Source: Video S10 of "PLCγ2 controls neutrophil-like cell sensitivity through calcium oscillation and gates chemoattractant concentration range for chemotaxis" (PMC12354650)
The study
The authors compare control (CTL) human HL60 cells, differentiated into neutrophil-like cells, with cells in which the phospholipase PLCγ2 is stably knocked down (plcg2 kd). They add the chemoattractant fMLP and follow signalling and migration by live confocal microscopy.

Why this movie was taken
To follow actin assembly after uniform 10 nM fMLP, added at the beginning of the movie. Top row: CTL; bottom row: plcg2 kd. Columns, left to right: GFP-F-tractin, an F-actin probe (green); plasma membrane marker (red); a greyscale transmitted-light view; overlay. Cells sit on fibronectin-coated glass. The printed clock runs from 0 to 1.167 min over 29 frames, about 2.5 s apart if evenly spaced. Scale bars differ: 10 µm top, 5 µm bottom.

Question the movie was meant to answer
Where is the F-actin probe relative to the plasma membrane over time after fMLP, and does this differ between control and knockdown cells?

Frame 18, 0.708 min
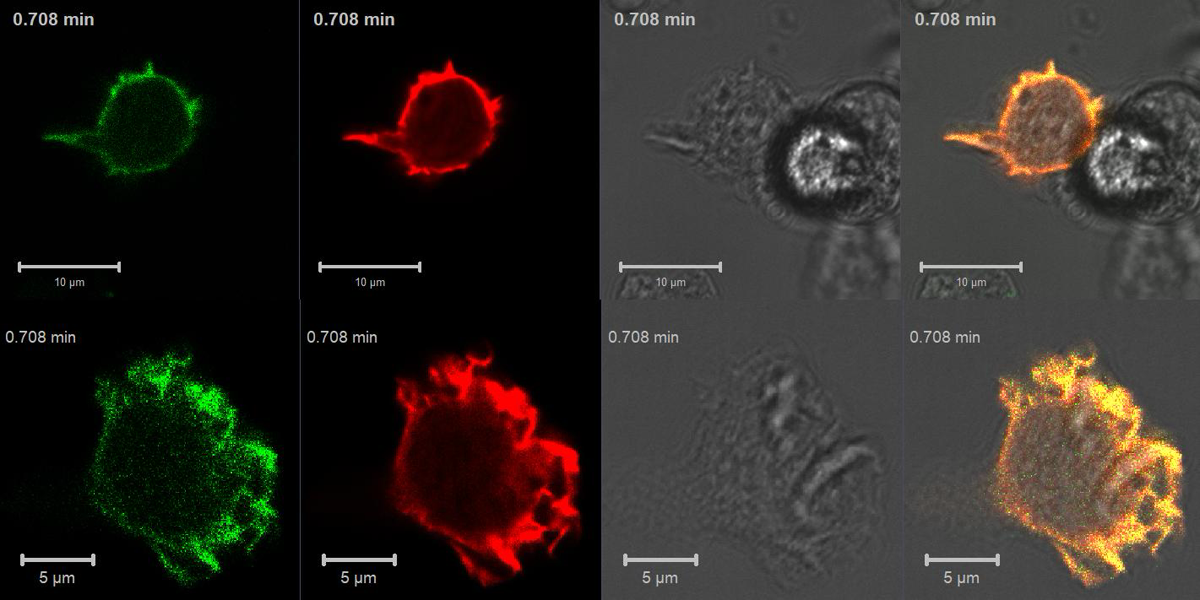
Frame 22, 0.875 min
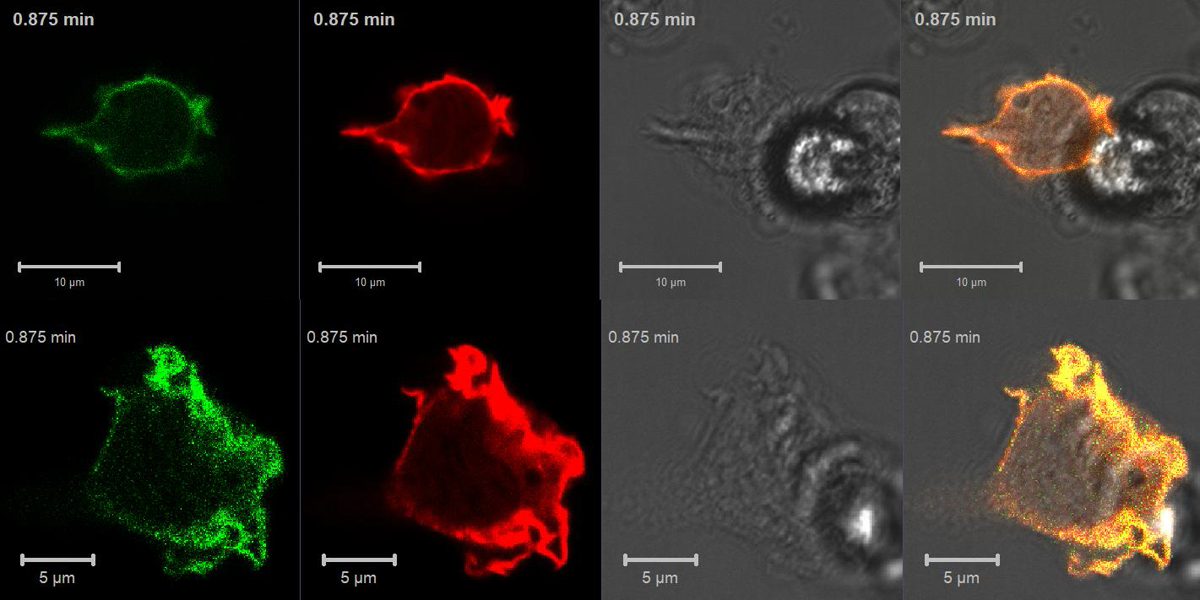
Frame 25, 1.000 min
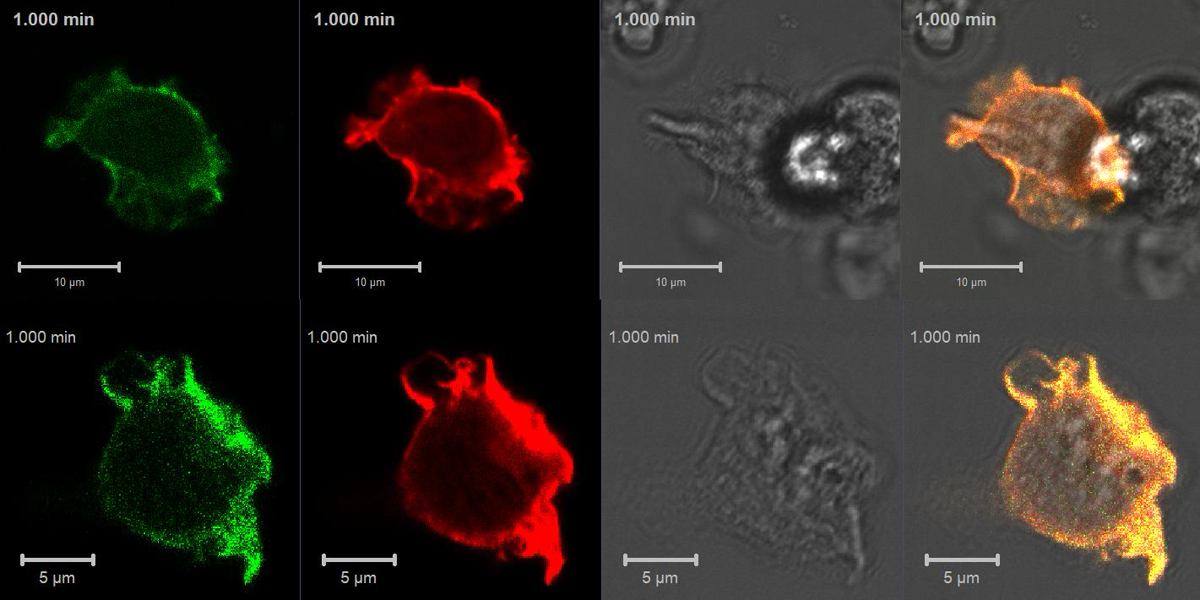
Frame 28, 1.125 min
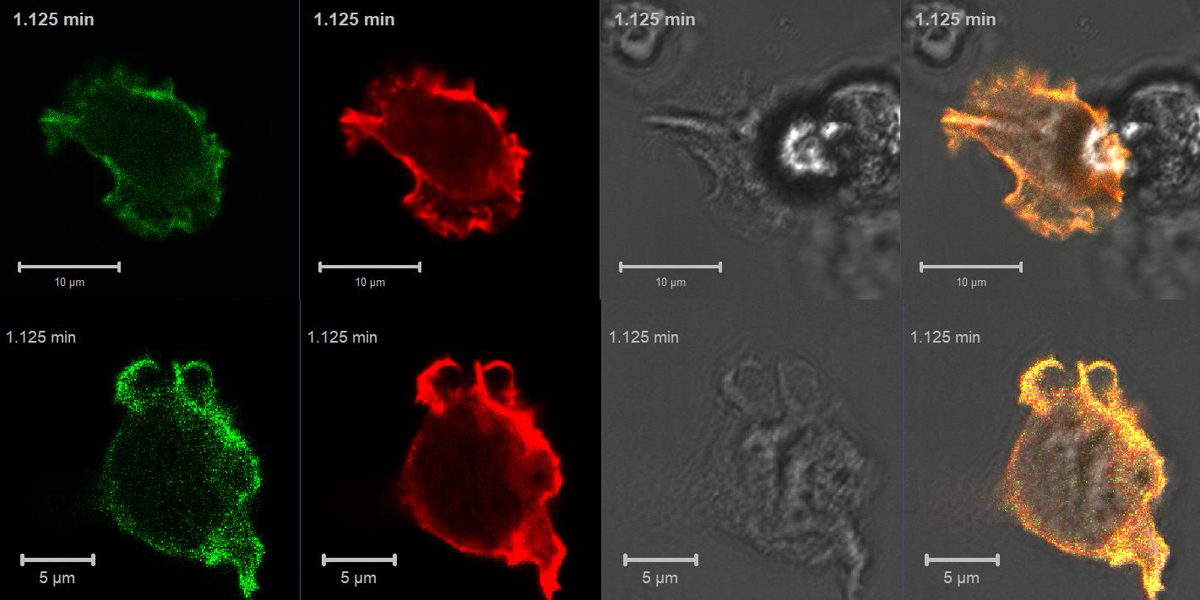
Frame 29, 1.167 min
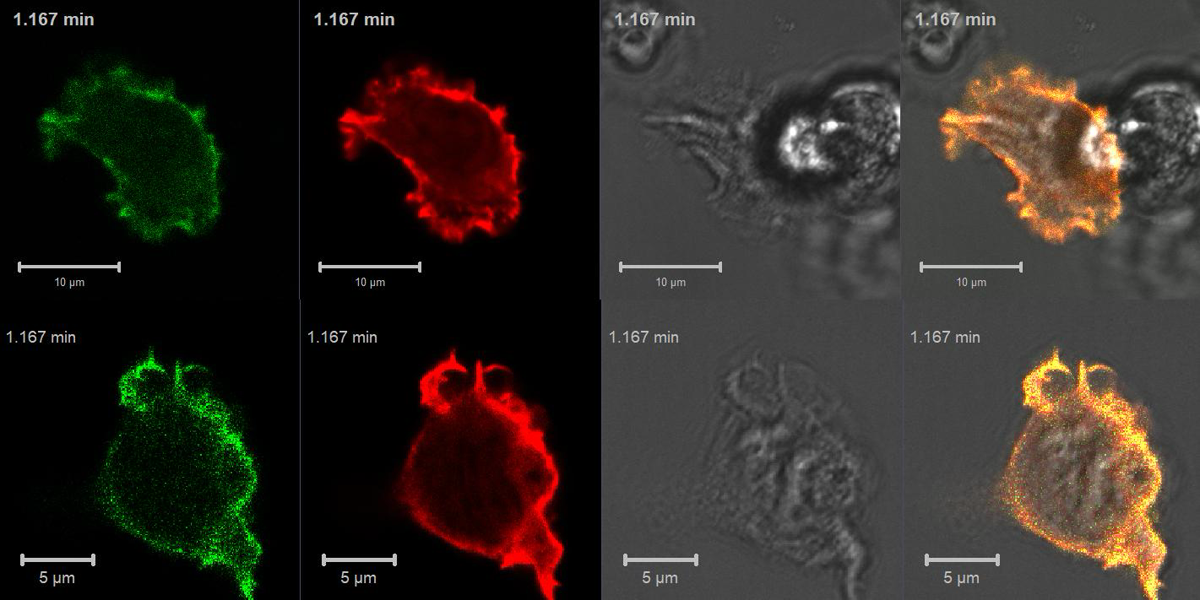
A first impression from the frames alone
Two mirror-image curled loops form side by side, and the first appears as a faint complete arc before it thickens into a hook. Seen: the flank hook joins the knob through a thin, weak arc at 0.958-1.000 min. The arm then thickens and reopens by 1.125 min, while a second loop forms on the adjacent spike from about 1.083 min and has lost its outer arm by 1.167 min. Both loops are also visible in transmitted light. Established: open macropinocytic cups carry branched actin in their walls, whereas a bleb starts as actin-poor membrane and is lined by actin seconds later. Inference: a weak arc that strengthens suits either a cup wall sweeping into the section or a bleb-like membrane being re-corticated. The dark interior favours a cup, but the cell body is itself dim in both channels, so a bleb is not fully excluded. Repeated cups that open without closing would be a notable phenotype if common in PLCγ2-depleted cells, because PIP2 and DAG turnover is linked to macropinosome closure in other work.

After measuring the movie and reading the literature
Curling membrane sheets form two brief loops
Two loops at the edge of one stimulated PLCγ2-depleted neutrophil-like cell are best read as thin actin-rich sheets curling through the optical slice, and because one control cell in a sister movie makes a similar arm that also disappears without a traced closure, a closing defect is not supported.

Not testable here: the three-dimensional shape, fluid filling and sealing of these loops. One optical plane and one knockdown cell are available, so what follows about cups is inference.

Neutrophil-like cells throw out thin sheets of membrane packed with actin. In one slice a curved sheet looks like a hook or ring. The question is whether these two loops are ordinary curled sheets, blebs, or drinking cups that fail to shut.

Seen: both loops (2 of 2, one cell) appear in actin, membrane and transmitted light. In loop 1 a bright front climbs from the flank hook; on the left side membrane signal goes 5, 21, 71, 171, 246 over frames 23-27 and actin 4, 18, 33, 73, 146. The weakest point of its wall never exceeds 35, about a third of one flank membrane, and it is nearly open at frame 28. Loop 2 reaches 80 and falls to 30. The first reader's sequence is therefore right, but loop 1 was never strongly closed.

For a sheet: actin does not lag membrane in either loop, the early arc is fainter than a single membrane although outlined in transmitted light, and loop 1's lumen is darker than cytoplasm. Against it: loop 2's lumen is 0.59-0.79 of cytoplasm in green, a few sectors are actin-poor, and loop 1 shrinks as it thickens. I put sheets at about 78% and blebs at 13%.

The failed-closure phenotype lacks support. In Video 9 one control cell shows the same picture: an outline in transmitted light, then an arm around a dark space, weakly closed (9-28) and gone by the fourth frame. Its vacuoles were already there and cannot be credited to that arm. In Video 8 one knockdown cell holds an enclosed lumen through frames 19-34, but its closure was not seen. A persistent knockdown ring in Video 9 has a cytoplasm-bright lumen and could be a bleb. So closure is counted in neither genotype, and frequency remains open.

The source paper shows this loop in Figure 5A without comment and plots only mean probe translocation. Lamellar sheets and rosettes are established in HL-60 cells on fibronectin (PMC5614560). Macrophage ruffles that round up and collapse unsealed are known under PI3K inhibition (PMC8355319), and a PLC inhibitor blocks macrophage macropinocytosis (PMC4310286). What remains new is the occurrence in one PLCγ2-depleted cell, with cause and mechanism untested.

Verdict: sound observation, known kind of structure, low interest.

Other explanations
(a) Bleb being re-corticated: about 13% (loop 2 more than loop 1). For: round smooth outline; thickening and shrinkage; loop 2's lumen is near body level. Against: actin does not lag membrane in either loop; the early wall is below flank membrane level; loop 1's lumen is dark.
(b) Cup that fails to close because PLCγ2 is low: about 4%. For: 0 of 2 loops seen sealed by the end of the movie (loop 2 followed four frames); PLC inhibitor blocks macropinocytosis in macrophages. Against: in 1 control cell (Video 9) the curled arm also has a low dam (9, 28, 10 in frames 37-39) and is gone as a loop by frame 40, so 0 of 1 traced control arm was seen to seal either; in 1 knockdown cell (Video 8) a lumen stays enclosed in frames 19-34 (green dam 78-125), although its closure was not seen and seeds were fixed boxes. No frequencies.
(c) Pure focus or stage drift: about 4%. Against: stable flank intensity; the two loops change out of step.
(d) Compression or display: about 1%. Blocky faint red exists in frames 22-24, but three channels agree.

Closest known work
Nearest: PMC5614560 (passages opened): HL-60 cells on fibronectin make free-standing lamellar sheets and rosettes, distinct from blebs. Same cell line, surface and kind of structure; differs in 3D imaging and no PLCγ2 depletion. Left as new: only that two such loops appear in one PLCγ2-depleted cell after fMLP.
PMC8355319 (opened): macrophage ruffles curl into macropinosomes, and collapse unsealed when PI3K is inhibited; differs in cell and signalling.
PMC4310286 (opened): PLC inhibitor U73122 blocks M-CSF macropinocytosis in macrophages; uptake assay, other cell.
PMC13406137 (opened): human neutrophils form ruffles and cups after PMA via DAG-PKCβ; different stimulus.
PMC4689489, PMC5154761: abstracts only.

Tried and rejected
My first draft used the Video 9 knockdown ring as proof that knockdown cups close. Rejected: green dam 50-72 in frames 65-75 but a lumen at body level in green (29-39 against 32; red 4-16 against 30), so a bleb is possible. It also said rings in controls 'do close'; narrowed, because the control vacuoles were already present beside the arm in frames 36-40 and were not traced to it.
Video 8 knockdown left ring: green dam 132-157 at frames 20-23, then lost by 25-27; drift out of the fixed box or plane, or opening, cannot be told apart. Video 8 'bottom' and 'vac' lumens were enclosed throughout the window, so their formation was not measured.
G/R in frames 28-29 is unreliable (red saturated) and in 22-23 too dim. The main control row's oval ring was not traced. Searches for PLCγ2 and cups in neutrophils gave no match.

